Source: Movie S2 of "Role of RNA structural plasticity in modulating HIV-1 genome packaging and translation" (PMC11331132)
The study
HIV-1 transcripts start with one (1G) or three (3G) guanosines at the capped 5′ end. The authors study how this start site and the 5′ leader RNA structure relate to genome packaging and translation, using biophysical and cell assays.

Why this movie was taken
It is part of a live-cell competitive translation assay. Human HEK 293T cells were cotransfected with equal amounts of two modified full-length proviral plasmids (NL4-3 strain): one makes 1G transcripts encoding Gag-CFP (mCerulean), the other 3G transcripts encoding Gag-YFP (mVenus). Both also express mCherry from the nef locus, a fluid-phase marker for cell tracking. Three labelled panels: mCherry (left, red), YFP (middle, yellow), CFP (right, blue). Widefield, 20x objective; images every 30 min for 48 h, imaging begun about 4 h after transfection. CFP was normalized for detection differences. No clock or scale bar is visible in the supplied frames; the first is black apart from the labels.

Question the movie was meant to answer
How do the YFP and CFP Gag signals change over time in the same cells, and how do they compare?

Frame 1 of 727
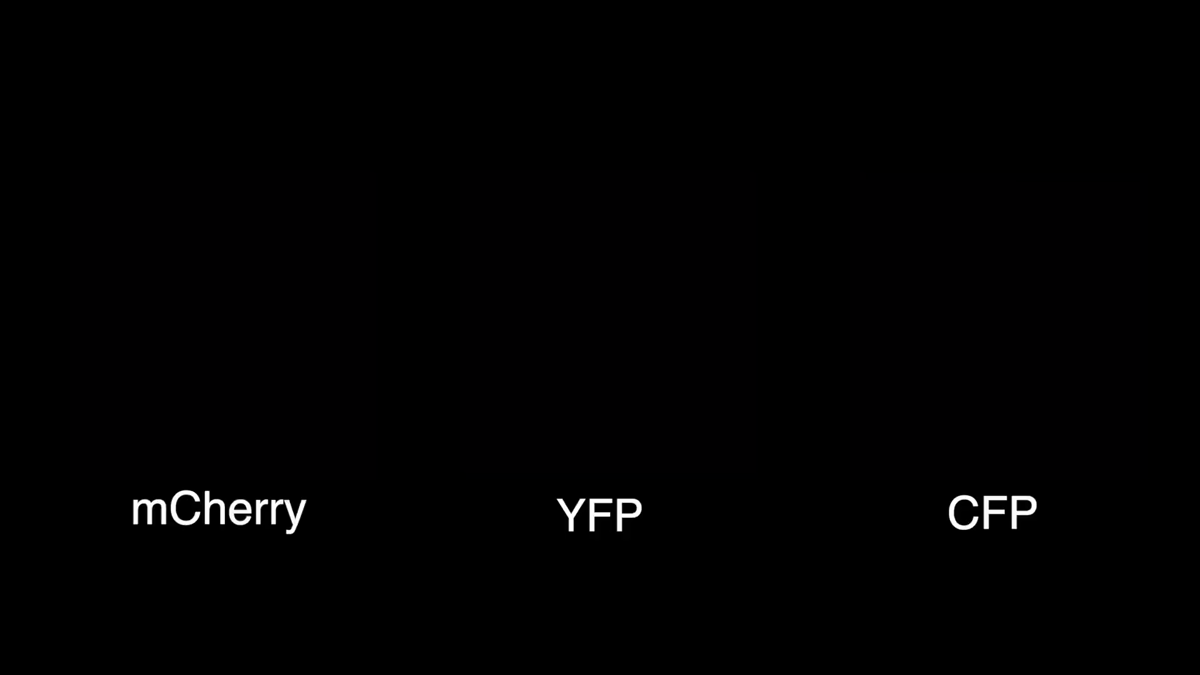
The HEK 293T cells here have been made into HIV-1 producer cells, each potentially carrying two proviral plasmids that compete for the same transcription, export and translation machinery. From each plasmid, RNA polymerase II makes a full-length transcript that is either spliced or kept whole. In other HIV-1 work, fully spliced messages such as nef leave the nucleus without help, while unspliced RNA needs the viral protein Rev. mCherry, made from the nef locus, should therefore probably appear before Gag. Unspliced RNA serves as both Gag mRNA and genome. Earlier studies found that 1G RNA tends to fold with its cap sequestered, favouring dimerization and packaging, while 3G RNA leaves the cap more exposed to the translation machinery. Gag-CFP reports protein made from 1G RNA and Gag-YFP protein made from 3G RNA, so the assay asks whether 3G out-translates 1G within the same cell.

For now, no cell shows detectable mCherry, Gag-YFP or Gag-CFP. About 4 h after transfection, that fits plasmids still reaching nuclei and the first proteins still being made and maturing their fluorophores. Unlabelled cells are invisible in these channels, though, and a blank opening frame would look the same, so this darkness cannot prove that expression is absent.

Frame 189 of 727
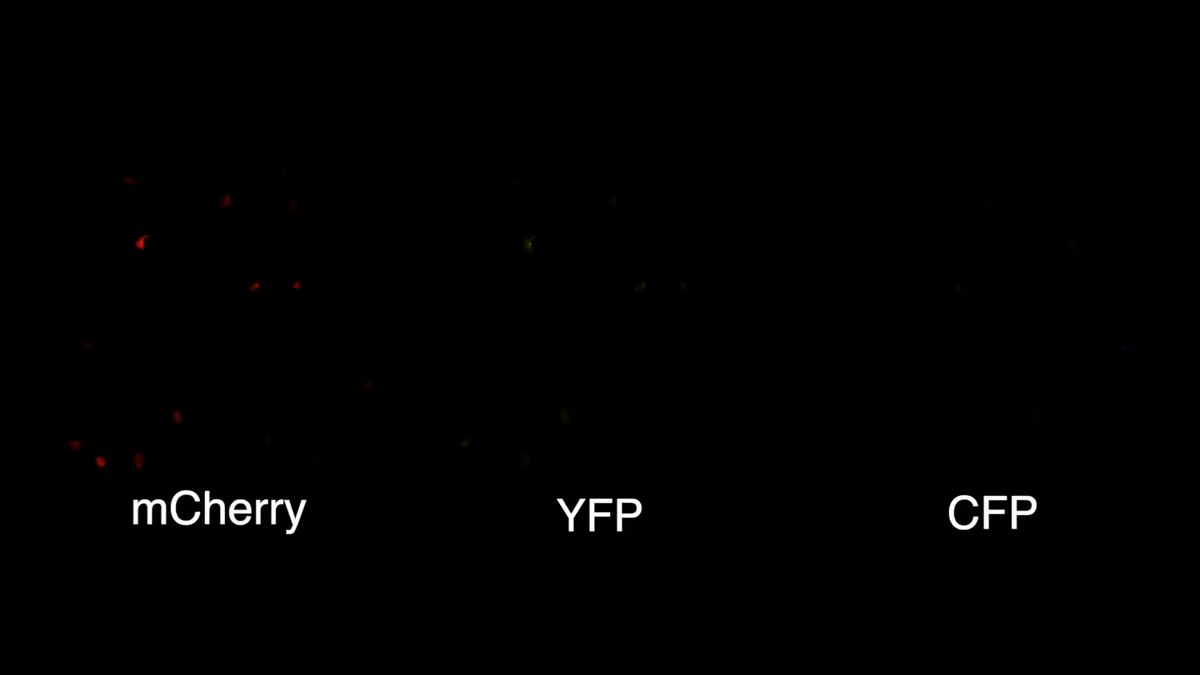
The HEK 293T cells have begun making viral proteins after a long silent period. No cell shows any marker until about 12.5 h after transfection, when a first cell turns on mCherry; by about 16.5 h roughly a dozen show it. Their very different brightness probably reflects differences in plasmid dose and in when transcription began. Gag-YFP is present but much fainter, in only about half of these cells. It is strongest in the elongated cell that is also among the brightest for mCherry, as expected if delivery and transcription set overall output. One bright mCherry cell near the lower edge has no detectable Gag of either kind, so the products are not strictly coupled.

In cells that already show Gag, mCherry became detectable about 0.5 to 1.5 h earlier. That lead fits early spliced nef messages preceding Rev-dependent Gag RNA, but does not prove it: both plasmids contribute mCherry, and detection sensitivity may differ. The CFP panel is left-right mirrored; allowing for this, barely detectable Gag-CFP lies in several of the same cells. Its faintness is an early hint that 3G RNA is yielding more Gag than 1G RNA. One cell at the left edge, however, shows faint Gag-CFP before any Gag-YFP, so the balance differs between cells, probably through plasmid uptake or detection limits.

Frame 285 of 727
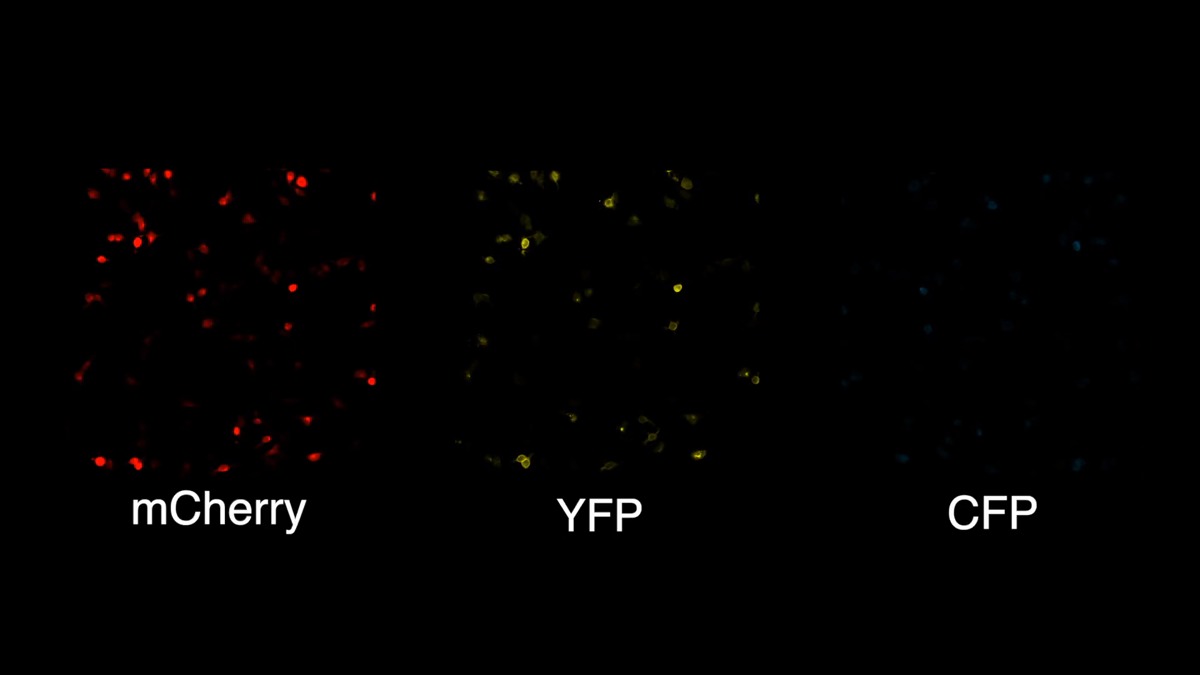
The producer cells have moved from patchy onset into rising viral gene expression. Dozens of cells now carry mCherry, late starters keep appearing, and Gag-YFP brightens in most of the stronger ones. Many Gag-YFP cells look hollow while mCherry fills them, as expected for Gag kept out of the nucleus and, probably, moving to the plasma membrane.

Allowing for the mirrored CFP panel, the brightest Gag-CFP cells pair with bright Gag-YFP cells. Both plasmids therefore seem active in these cells, yet Gag-CFP rises only faintly, and every cell bright enough to compare shows more Gag-YFP. This supports 3G RNA yielding more Gag, though relative Gag RNA abundance is unmeasured here. The bright lower-edge mCherry cell has begun to make Gag but still holds roughly a tenth of either Gag seen in its equally bright neighbour, as if its late phase were delayed.

At least four early producers, at the left edge, the lower left and right of centre, each lost all mCherry within a single 30-min interval while some Gag-YFP stayed behind. The left-edge cell had rounded and condensed more than an hour before. Their Gag-YFP remnants are ragged or punctate, drift slightly and fade over the following images. Probably these cells died and leaked soluble mCherry, leaving membrane-bound or assembled Gag; simple detachment fits less well.

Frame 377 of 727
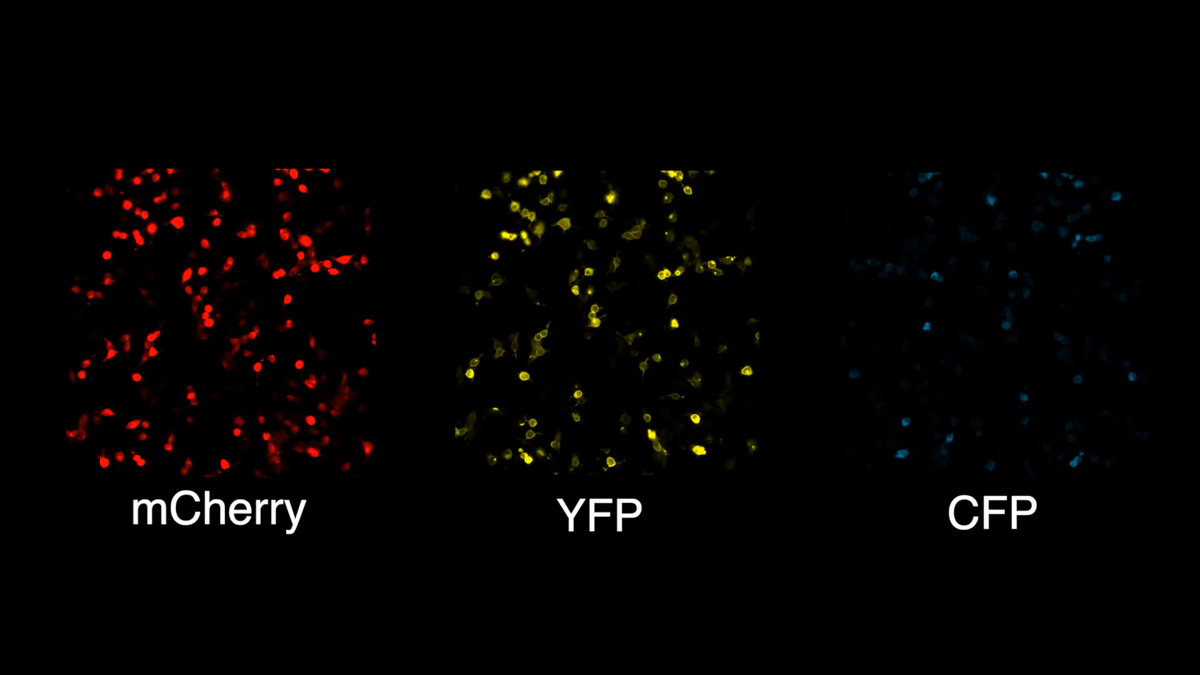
The producer cells are now in a strong late phase of viral expression, in which unspliced RNA is heavily used to make Gag. mCherry recruitment continues steadily, with many initially faint cells becoming bright, and Gag-YFP follows in most of them, its total rising about fivefold over the interval. Gag-YFP still forms rings around dark centres in many cells, as expected for Gag excluded from the nucleus and probably enriched at the plasma membrane.

Gag-CFP has also risen and can now be seen in dozens of cells. Allowing for the mirrored panel, its brighter cells, including the row near the upper right edge of the mCherry field, again match Gag-YFP producers. So 1G RNA is translated, but in cells that can be compared its product stays several times dimmer while both rise. A delay in CFP detection alone therefore looks less likely, though unequal RNA supply remains possible.

One early, very bright cell right of centre lost all three signals within one 30-min step, at about 26 h. Unlike the earlier losses, this fits detachment, or lysis that left no Gag behind. Four other round producers lost mCherry just as sharply but left Gag-YFP remnants, repeating the pattern of a leaking cell that keeps some of its Gag.

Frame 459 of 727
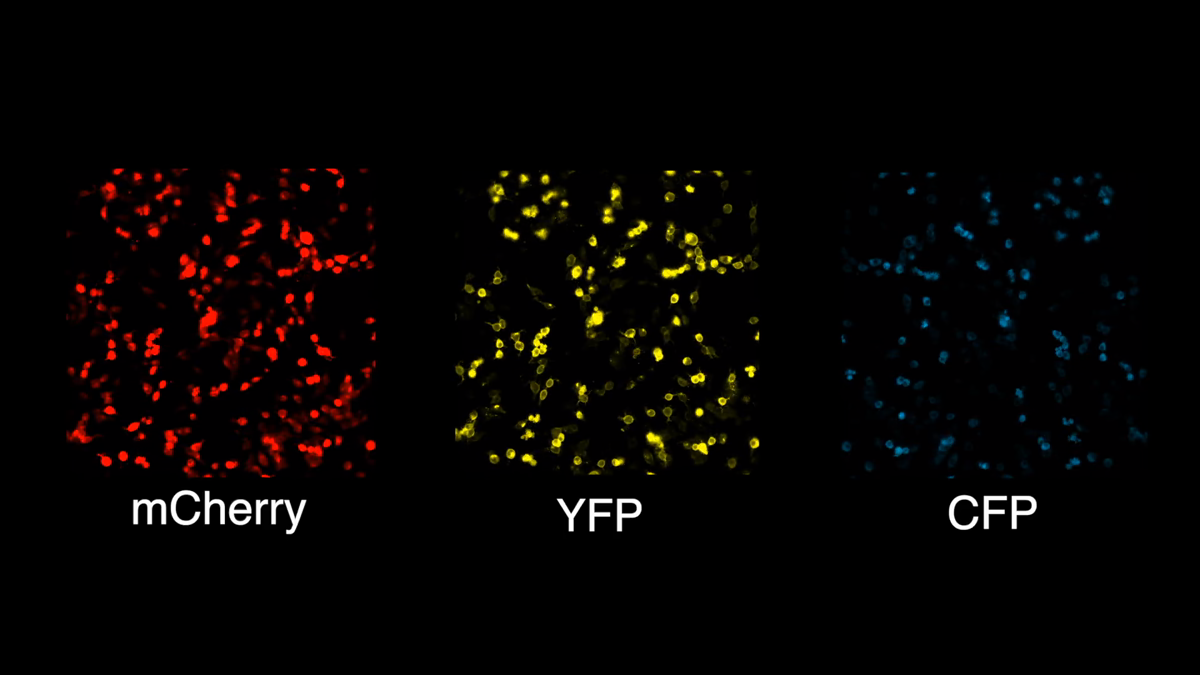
The producer cells are making more Gag from both RNAs, which now rise together: each Gag roughly doubles or more over the interval. Gag-CFP was faint in dozens of cells and is now clear in many more, some with hollow centres like Gag-YFP. Allowing for the mirrored panel, the left-side cluster and the upper-right row gain both Gags together, so 1G RNA is steadily translated alongside 3G RNA, not silenced. Gag-YFP is still several times brighter than Gag-CFP in producers dim enough to compare, with no clear move toward parity. Only the brightest Gag-YFP cells reach display saturation, which makes the summed signals understate the difference.

mCherry recruitment is gradual: a line of barely visible cells below centre brightens progressively, probably from late or low-dose expression. Near the centre, three distinct bright cells become one mass. Crowding or overlap is likelier than Env-driven fusion, since HEK 293T cells normally lack CD4.

Turnover continues, and takes two forms. Two rounded bright cells on the left lose mCherry and both Gags completely in a single step, consistent with detachment. Others, including cells near the upper edge, lose mCherry just as fast but leave ragged Gag-YFP that fades over hours, consistent with death and membrane rupture.

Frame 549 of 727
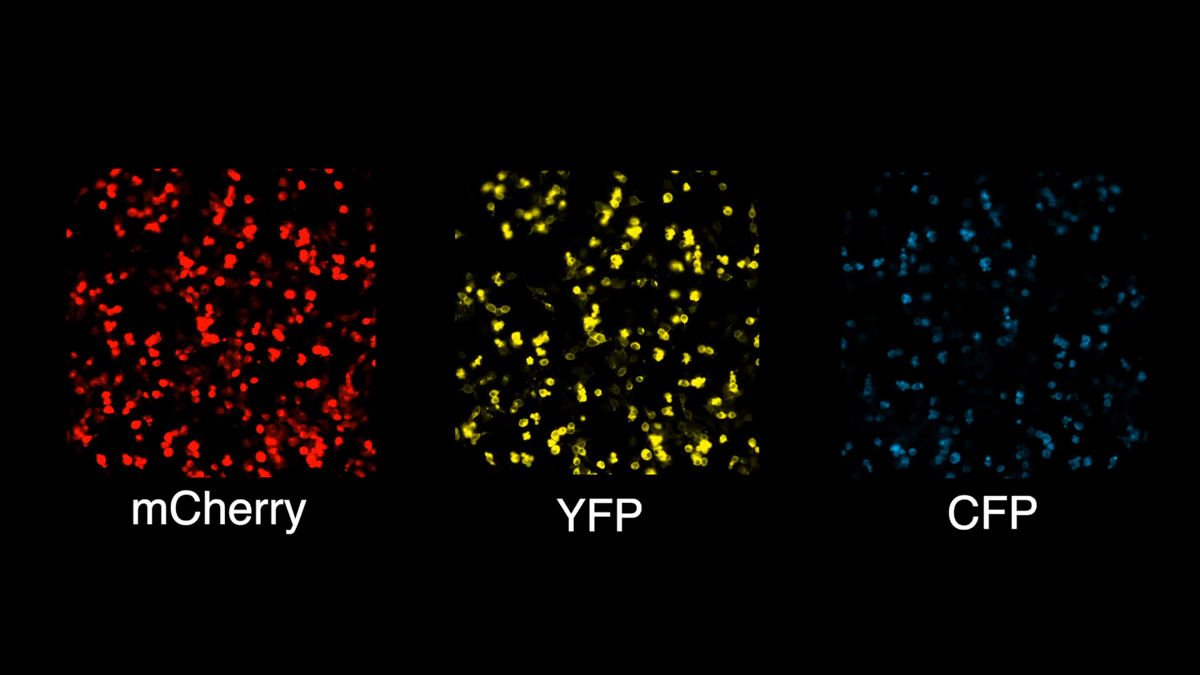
The HEK 293T cells are still accumulating Gag from both RNAs, with no sign of either template shutting down: both Gags and mCherry each rise by about a third. Gag-CFP becomes detectable in more cells across the field, and allowing for the mirrored panel, many match Gag-YFP producers. Gag-YFP remains brighter. Its dim hollow cells in the lower half are probably weaker or later producers; Gag remains outside their nuclei.

Many bright producers now sit in tight, lobed groups of rounded cells. A vertical chain left of centre folds into a shorter, more compact clump, abruptly near the end of the interval. Cell adhesion and migration explain this well, and division may add neighbours, but rounding could also reflect stress from heavy viral expression. The central mass now shows separate lobes, and Gag-YFP outlines individual cells at its lower side, which fits crowding better than fusion, although lobes alone cannot exclude it.

mCherry keeps filling most producers while a few neighbours stay dim, so output remains highly uneven, probably through plasmid dose.

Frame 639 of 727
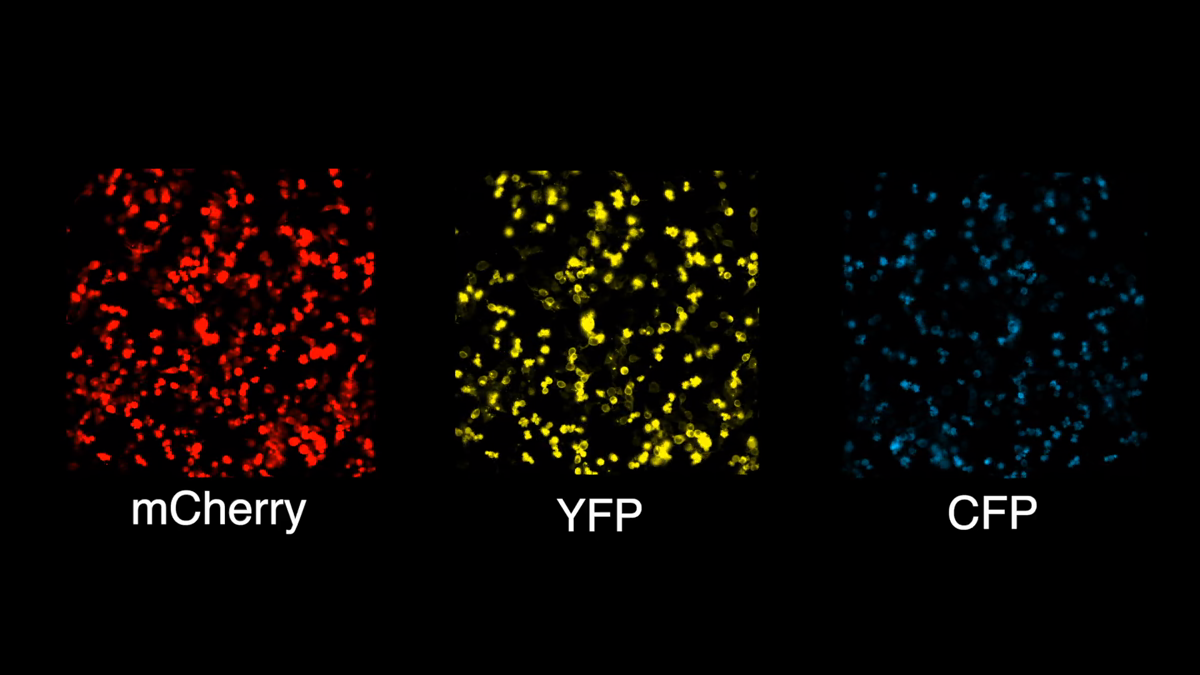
The producer population is still gaining viral protein late in the experiment, with total mCherry and both Gags each up by about a fifth to a quarter. New weak producers join while established ones also fill in, so the area of strong mCherry grows as well as that of dim mCherry. A flat, branched cell in the upper left shows the sequence in one late starter: mCherry fills it gradually, Gag-YFP follows a few hours later and reaches along its arms, and Gag-CFP is only just detectable by the end. Late expression, or low doses passed on by division, would explain this.

More cells show Gag-YFP as rings, so newer Gag is also kept out of nuclei. Gag-CFP appears in somewhat more cells, but its brightest cells gain little, probably as synthesis there nears balance with loss. 1G RNA therefore still yields Gag without overtaking 3G output: cells below Gag-YFP saturation keep several-fold more Gag-YFP signal.

Bright groups above centre resolve into several small rounded lobes, through division, rearrangement or perhaps early death. Next to the centre, at about 43.5 h, one of the largest rounded producers loses all three signals in a single step, most simply by detaching. The central mass draws its upper lobe back in, so its shape is fluctuating; crowding remains likelier than fusion but is not proven.

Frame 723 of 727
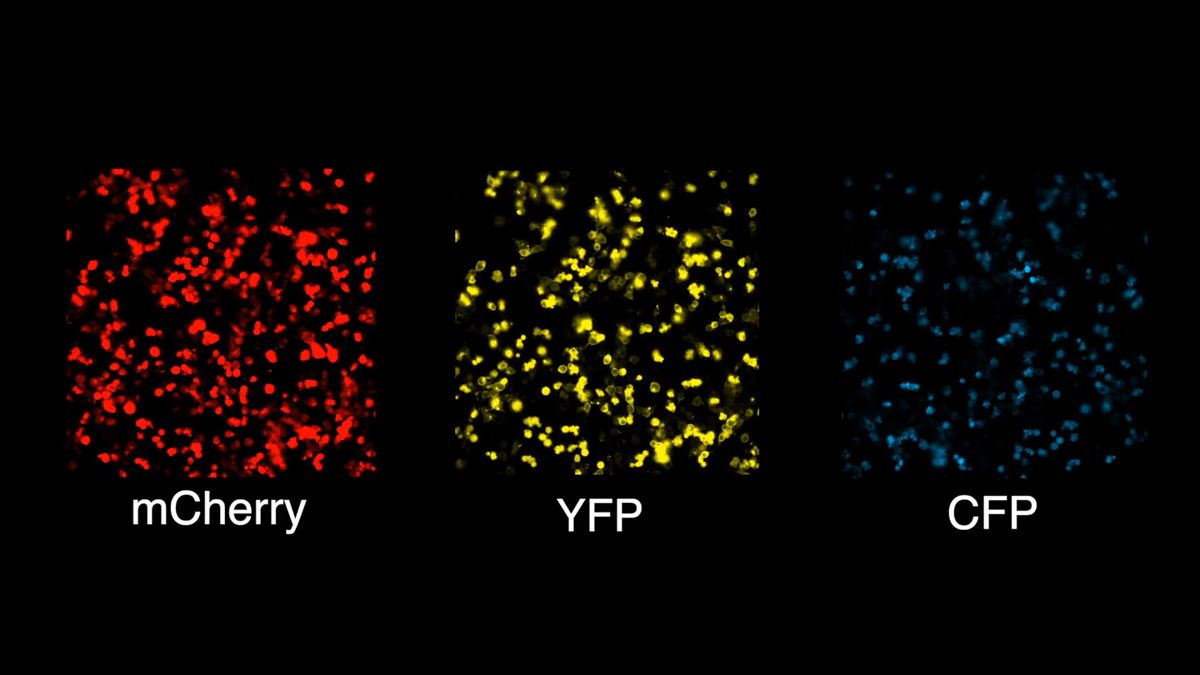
The producer cells are still accumulating viral protein, but more slowly: total mCherry and both Gags each rise by only about 10 to 15% between about 46.5 and 52 h, while the brightest Gag-CFP cells no longer gain. Most of the remaining rise probably comes from cells still filling up. Gag-YFP still outshines Gag-CFP in all the producers dim enough to compare. That fits 3G RNA yielding more Gag, with 1G RNA remaining translated throughout. Stable proteins would keep cells bright even after synthesis slowed, so the signals report accumulated Gag, not current translation rate.

One exception is the lobed group above centre, where two compact Gag-CFP spots brighten sharply from about 51 h and become the brightest in the field. Because the change is local and abrupt, probably these rounding or dying cells concentrated their contents, or became autofluorescent, rather than suddenly favouring 1G translation. Gag-YFP and mCherry are already saturated there, so whether they rose too cannot be seen.

The central mass separates again into two lobes while the upper lobe's Gag signals become more diffuse. The large mass to its right changes shape, rejoins and ends as separate rounded pieces; Gag-YFP shows distinct cells inside it all along, one of which brightens briefly in both Gags before dimming. Both masses therefore look like adherent, crowded cells rather than stable fusions. Some upper Gag-YFP cells blur, probably from piling or lifting out of focus, so their dimming need not mean Gag loss.

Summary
Two proviral plasmids turn HEK 293T cells into HIV-1 producers. Unspliced 3G RNA yields Gag-YFP and 1G RNA yields Gag-CFP, while both plasmids contribute nef-locus mCherry. The image steps fit even playback of 30-min images over 48 h; times count from transfection. At about 4 h (frame 1) no signal was detectable, and the first mCherry cell appeared only at about 12.5 h. By about 16.5 h (frame 189) roughly a dozen cells showed mCherry, about half had faint Gag-YFP, and Gag-CFP was barely detectable. By about 23 h (frame 285) dozens of cells expressed mCherry, and Gag-YFP surrounded dark centres, as expected for Gag excluded from nuclei. Gag-CFP was visible in dozens of cells by about 29 h (frame 377) and clear in many more by about 34.5 h (frame 459). Late or weak producers kept joining while many established ones rounded and clustered. Accumulation slowed but did not stop: between about 46.5 h (frame 639) and 52 h (frame 723) each signal still rose by about 10 to 15%. Throughout, single cells lost mCherry within one 30-min step, probably through death or detachment.

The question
Largely answered for the direction, not for the mechanism. In most early cells mCherry came first, then Gag, and Gag-YFP was the stronger Gag. Both Gags then rose together. The CFP panel is left-right mirrored; once it is aligned, Gag-CFP and Gag-YFP vary together from cell to cell (frames 377 to 723), so both RNAs are used in the same cells. In cells below saturation the displayed Gag-YFP signal stayed roughly three to five times the Gag-CFP signal, with no clear move toward parity. Saturation touches under a tenth of the Gag-YFP area, so it hides the ratio only in the brightest cells. The companion movies show that the bias follows the RNA, not the fluorophore: with fluorophores swapped (Movie S1), 3G-derived Gag-CFP is about twice as bright as Gag-YFP, and with 1G RNA making both (Movie S3), Gag-YFP exceeds Gag-CFP only about 1.3- to 2-fold. Part of the difference here is therefore detection, and roughly a two- to threefold 3G advantage remains in display units. Other work found about 1.5-fold more intracellular Gag from a 3G-only than a 1G-only vector, each alone in cells, although 3G RNA is also spliced more (PMC11998490). That splicing bias means mCherry need not weigh the two plasmids equally. The movie does not separate translation efficiency from RNA abundance or Gag stability.

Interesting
1. A bright mCherry cell near the lower edge held about a tenth of either Gag found in its equally bright neighbour at frame 285, then gained both over many hours. Its unspliced RNA export may have been delayed by low Rev, or its splicing excessive. The delay is fairly secure; the cause is a guess. Added Rev, plus single-cell RNA FISH for spliced and unspliced transcripts, would test it.

2. About twenty bright cells lost mCherry within 30 min. More than half left ragged Gag-YFP that faded over hours; a few lost everything. Membrane rupture may release soluble mCherry but leave membrane-bound or assembled Gag, while detachment removes all. Both kinds also occur in Movie S3, so they do not depend on 3G RNA. I am fairly confident of the two patterns, less of the cause. A membrane-impermeant death dye and an assembly-defective or unmyristoylated Gag would test this.

3. Many producers rounded into tight groups, and two compact Gag-CFP spots in one group brightened sharply near the end. In HeLa cells Vpr alone causes prolonged mitotic rounding followed by death in some cells (PMC3899331), so viral cell-cycle arrest is possible if these plasmids keep vpr. Division, crowding or autofluorescence could explain parts of it, and my confidence is low. Nuclear and caspase reporters, vpr-deleted plasmids, and untransfected and mCherry-only controls would distinguish these. Env-deleted plasmids would also test whether the masses involve fusion, which their repeated separation argues against.

